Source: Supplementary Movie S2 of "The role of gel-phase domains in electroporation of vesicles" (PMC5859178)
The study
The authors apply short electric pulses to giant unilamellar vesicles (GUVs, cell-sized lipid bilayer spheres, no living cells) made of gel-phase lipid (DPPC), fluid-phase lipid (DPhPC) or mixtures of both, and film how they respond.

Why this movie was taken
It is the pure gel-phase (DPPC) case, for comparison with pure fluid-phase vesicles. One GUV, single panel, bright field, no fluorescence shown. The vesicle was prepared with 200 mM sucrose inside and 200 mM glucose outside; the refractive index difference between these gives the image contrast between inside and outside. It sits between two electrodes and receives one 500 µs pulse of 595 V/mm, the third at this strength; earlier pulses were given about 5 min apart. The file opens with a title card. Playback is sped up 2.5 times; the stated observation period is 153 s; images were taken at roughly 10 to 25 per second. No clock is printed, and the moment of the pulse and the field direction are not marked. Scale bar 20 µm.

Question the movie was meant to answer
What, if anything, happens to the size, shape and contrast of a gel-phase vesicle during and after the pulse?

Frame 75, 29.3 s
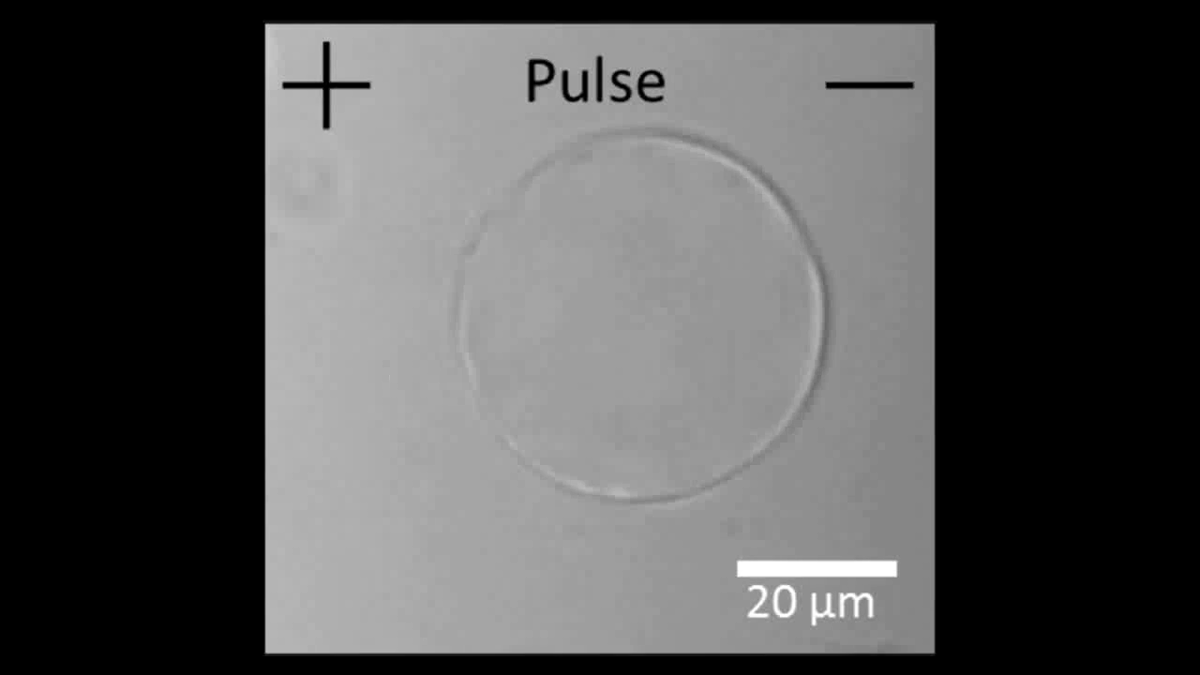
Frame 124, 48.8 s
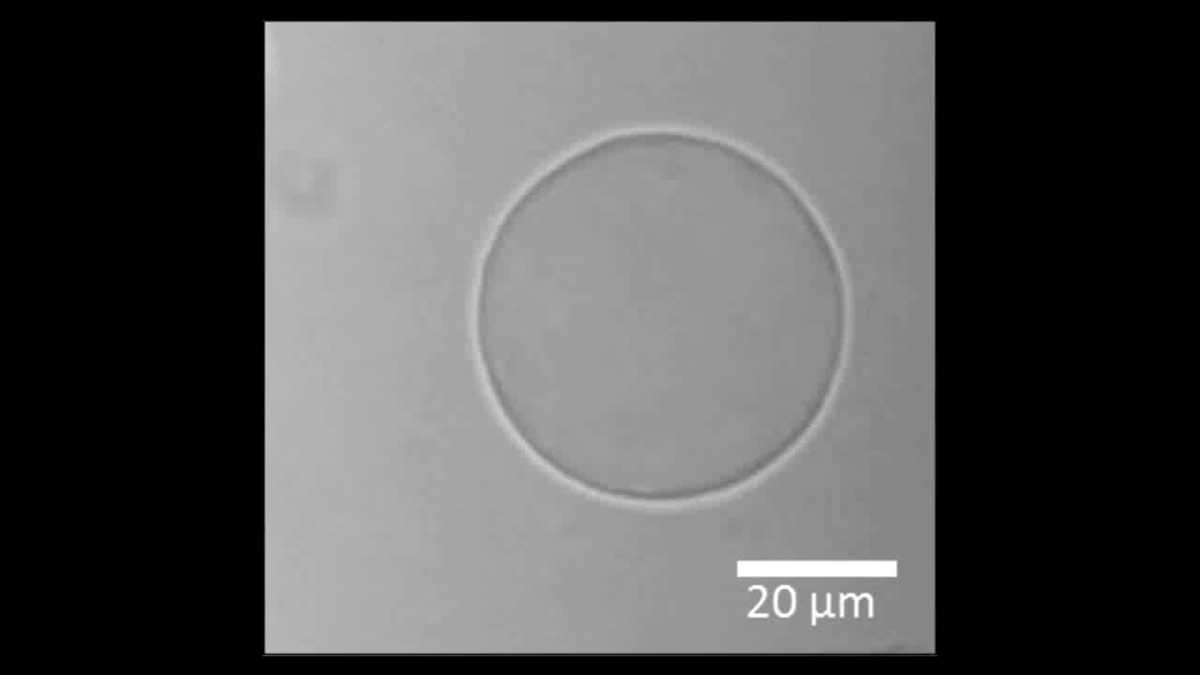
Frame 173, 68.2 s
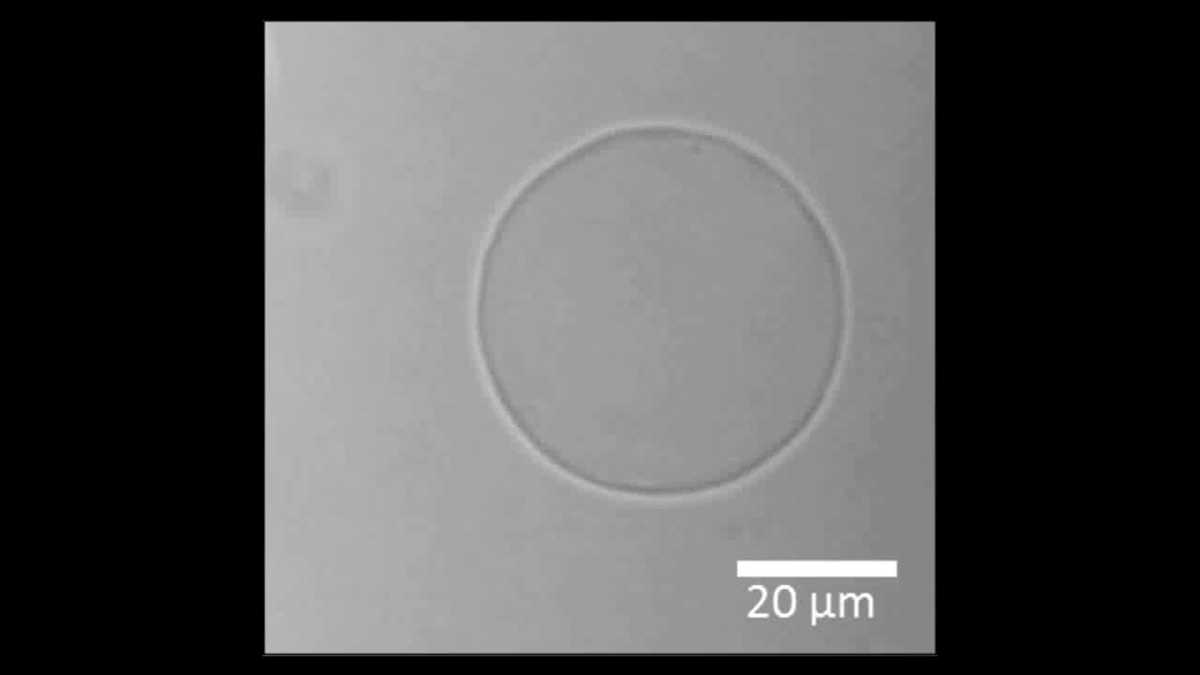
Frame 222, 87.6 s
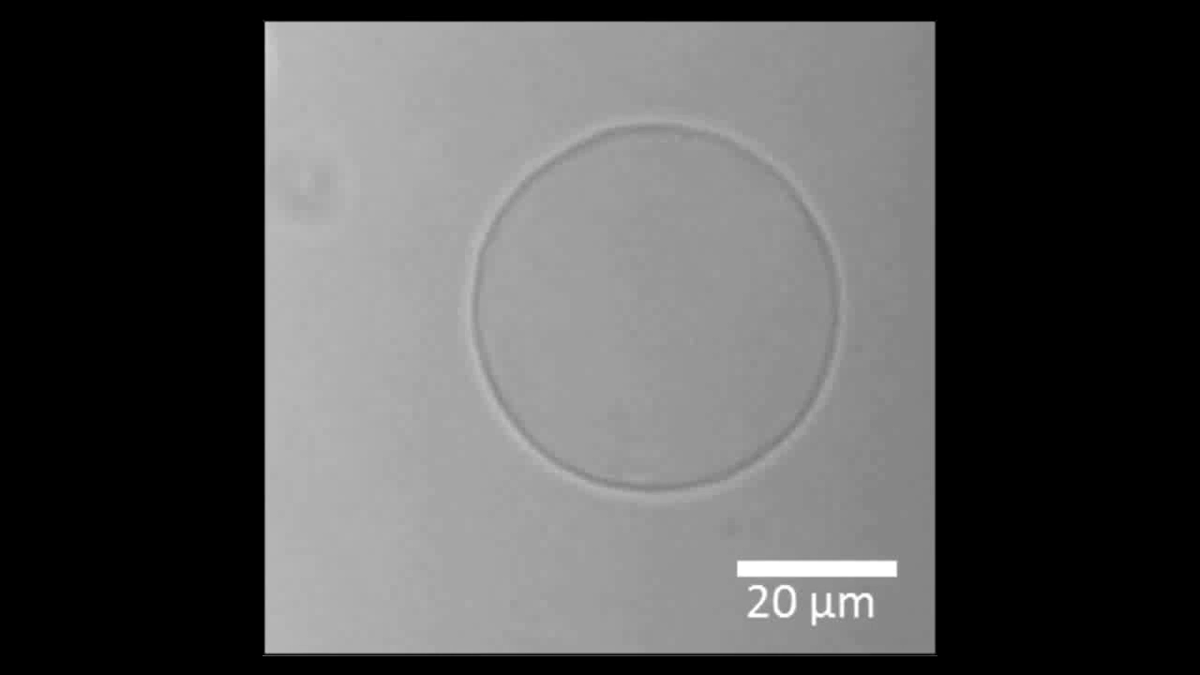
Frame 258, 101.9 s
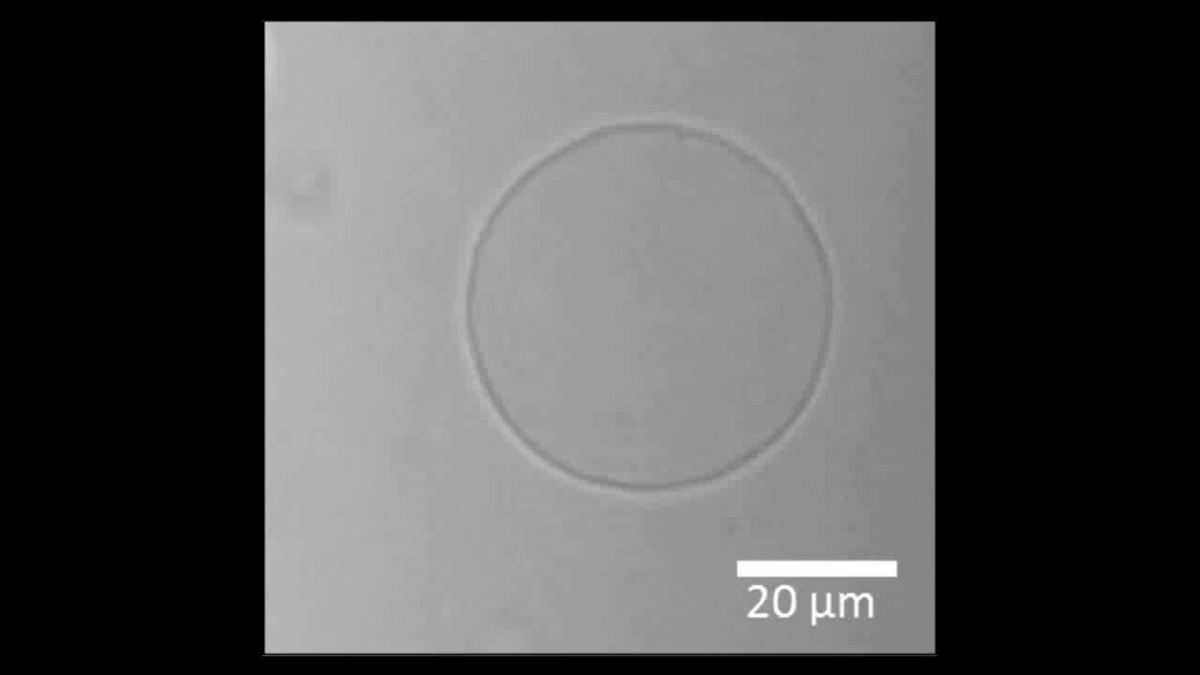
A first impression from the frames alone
A kink that appears with the pulse seems to persist at the same angular position to the end, including across the cut, like a permanent crease in the gel shell. Frames: just before the pulse this part of the rim is smooth at this resolution. At 29.3 and 30.5 s the rim is offset or broken there. A bend remains at about the same angle from the vesicle centre at 34.9 s and around 52 s. At 101.9 s it is a blunt corner, and from 111.8 to 153.0 s the clearest corner is again at about this angle. Angles are by-eye estimates. Known: gel-phase DPPC resists shear and flows very little, so a crease or crack edge should not relax. Inference: the pulse made a plastic hinge or healed crack near the cathode-facing pole. This goes against my note 17, which suggested the shell had turned and brought other facets into view. It also shifts attention from the positive-side kink to the negative-side one.

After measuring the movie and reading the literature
Two corners on pulsed gel vesicle, one older
On one stiff lipid vesicle, the corner facing the negative electrode grew where a faint bend already existed before the electric pulse, while a second corner just below it is first seen after the pulse, and both are found at about the same angles after an unfilmed minute, as the vesicle buckles.

Tests that came out against a simple story, or could not be run, come first. This is one vesicle and one pulse. No unpulsed gel vesicle and no footage of the missing minute exist here, so cause is untested. My own first reading, that the pulse made no crease, was weakened by a later test.

A gel-phase vesicle that is porated and loses volume has too much stiff membrane for its contents and buckles; the authors report this, cite this movie and show the late corner in Figure 2F. The narrower question is whether the pulse stamped a lasting crease on the cathode side.

For the corner the reader named, mostly no. A bend at 8-9 degrees above the axis is there in 15 of 15 pre-pulse frames, in both the dark rim and the bright halo. It is faint: similar values occur in the tail of the fluid control (6% of 196 windows reach 3.5 degrees), so the case rests on repetition. After the pulse it is weaker and sits near 15 degrees. It grows slowly, and after the cut it is a clear corner at 16.5 degrees in 35 of 35 frames. The break seen at the pulse itself is a reversal of bright and dark rim over a cap from -25 to +18 degrees, while the vesicle jumps about 8 um.

For a second corner below the axis, the reader's idea does better. It is absent in 15 of 15 frames before the pulse and present soon after in 14 of 14 dark-rim traces, though in only 5 of 14 bright-halo traces, and in 35 of 35 after the cut. Both late corners lie near the cap's edges (p = 0.033, uncorrected, edges set by eye).

Persistence across the cut is mixed. All five strongest corners match within 10 degrees (p = 0.017, uncorrected), yet the full curvature profile matches no better than rotated versions (0.38-0.40 against 0.50), and the best shape match is at 136 degrees. Through the pulse the pattern is the opposite: the outline matches well (shape r = 0.72), but only 2 of 5 main corners do (p = 0.44).

Elsewhere, S5 (a mixture, not pure gel) holds pole-side corners in 5 of 5 measured frames. Figure S1B shows buckling of another gel vesicle at 600 V/mm, boxed on a field-facing flank.

What remains is modest: permanent buckling is known, and the new part is one vesicle's corner history, with older bends and the pulse both plausible contributors. Unpulsed vesicles, continuous recording and a dye z-stack would decide.

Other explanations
1. Reader's view, this pulse made a lasting crease near the cathode pole: about 0.35 in a weak form (the pulse set the corner pair, mainly the lower one), about 0.12 for the named upper corner alone. For: lower bend absent in 15/15 frames before; the transient cap edges (-25, +18 deg) lie 7.5 and 1.5 deg from late corners (rotation null p = 0.033, cap edges chosen by eye after seeing the data); corner lists match post to pre-cut 4 of 5 (p = 0.047) and across the cut 5 of 5 (p = 0.017). Against: upper bend present before; curvature correlation fails across the cut; none of the p values is corrected.
2. Different facets turned into view during the cut: about 0.3. For: curvature match no better than rotation, best shape match near 136 deg. Against: 5 of 5 corners match without rotation.
3. Optical artefact: very likely for the break in frames 75-80 (contrast reversal); possible for part of the new lower bend, which the bright halo shows in only 5 of 14 frames soon after the pulse; unlikely for the late corners, seen 35 of 35 in both rims and in Fig. 2F.
4. Earlier pulses or facets frozen in on cooling made the pre-pulse bend: cannot be separated.

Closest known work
Nearest opened: PMC5859178. Same vesicle; reports permanent buckling and, in Fig. S1B, buckling on a field-facing flank of another gel GUV at 600 V/mm. Left as new: only the corner history in one vesicle (upper bend before the pulse, lower bend first seen after it).
Knorr et al. (its ref 19, not opened; known through PMC5859178): irreversible cracks and folds in electroporated gel GUVs.
PMC8188222 (opened): keyword search for gel phase and wrinkles found nothing; not a precedent.
PMC12874633 (abstract opening only): simulated buckling of hollow microgel shells; analogous only.
From memory, not found by search: 'Gel phase vesicles buckle into specific shapes'. Searches 22-27, 32, 33 returned no open paper tracking one crease through a pulse; this is a limited search.

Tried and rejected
My first version said that the pulse made no crease and that the contour did not match across the cut. The added tests weakened both: the lower bend is first detected after the pulse, and 5 of 5 corners match across the cut. Those claims are narrowed. Polar fit with wrong centres discarded. Dark-rim trace in frames 75-82 unreliable (rms 1.9-3.9 px). S3 pre-pulse trace failed at debris. S1 debris masked. Codec refresh about every 9-10 frames means frame counts are not independent samples. Cannot be run with these data: unpulsed DPPC controls, the missing minute, z-stacks, reversed polarity, warming above the transition.

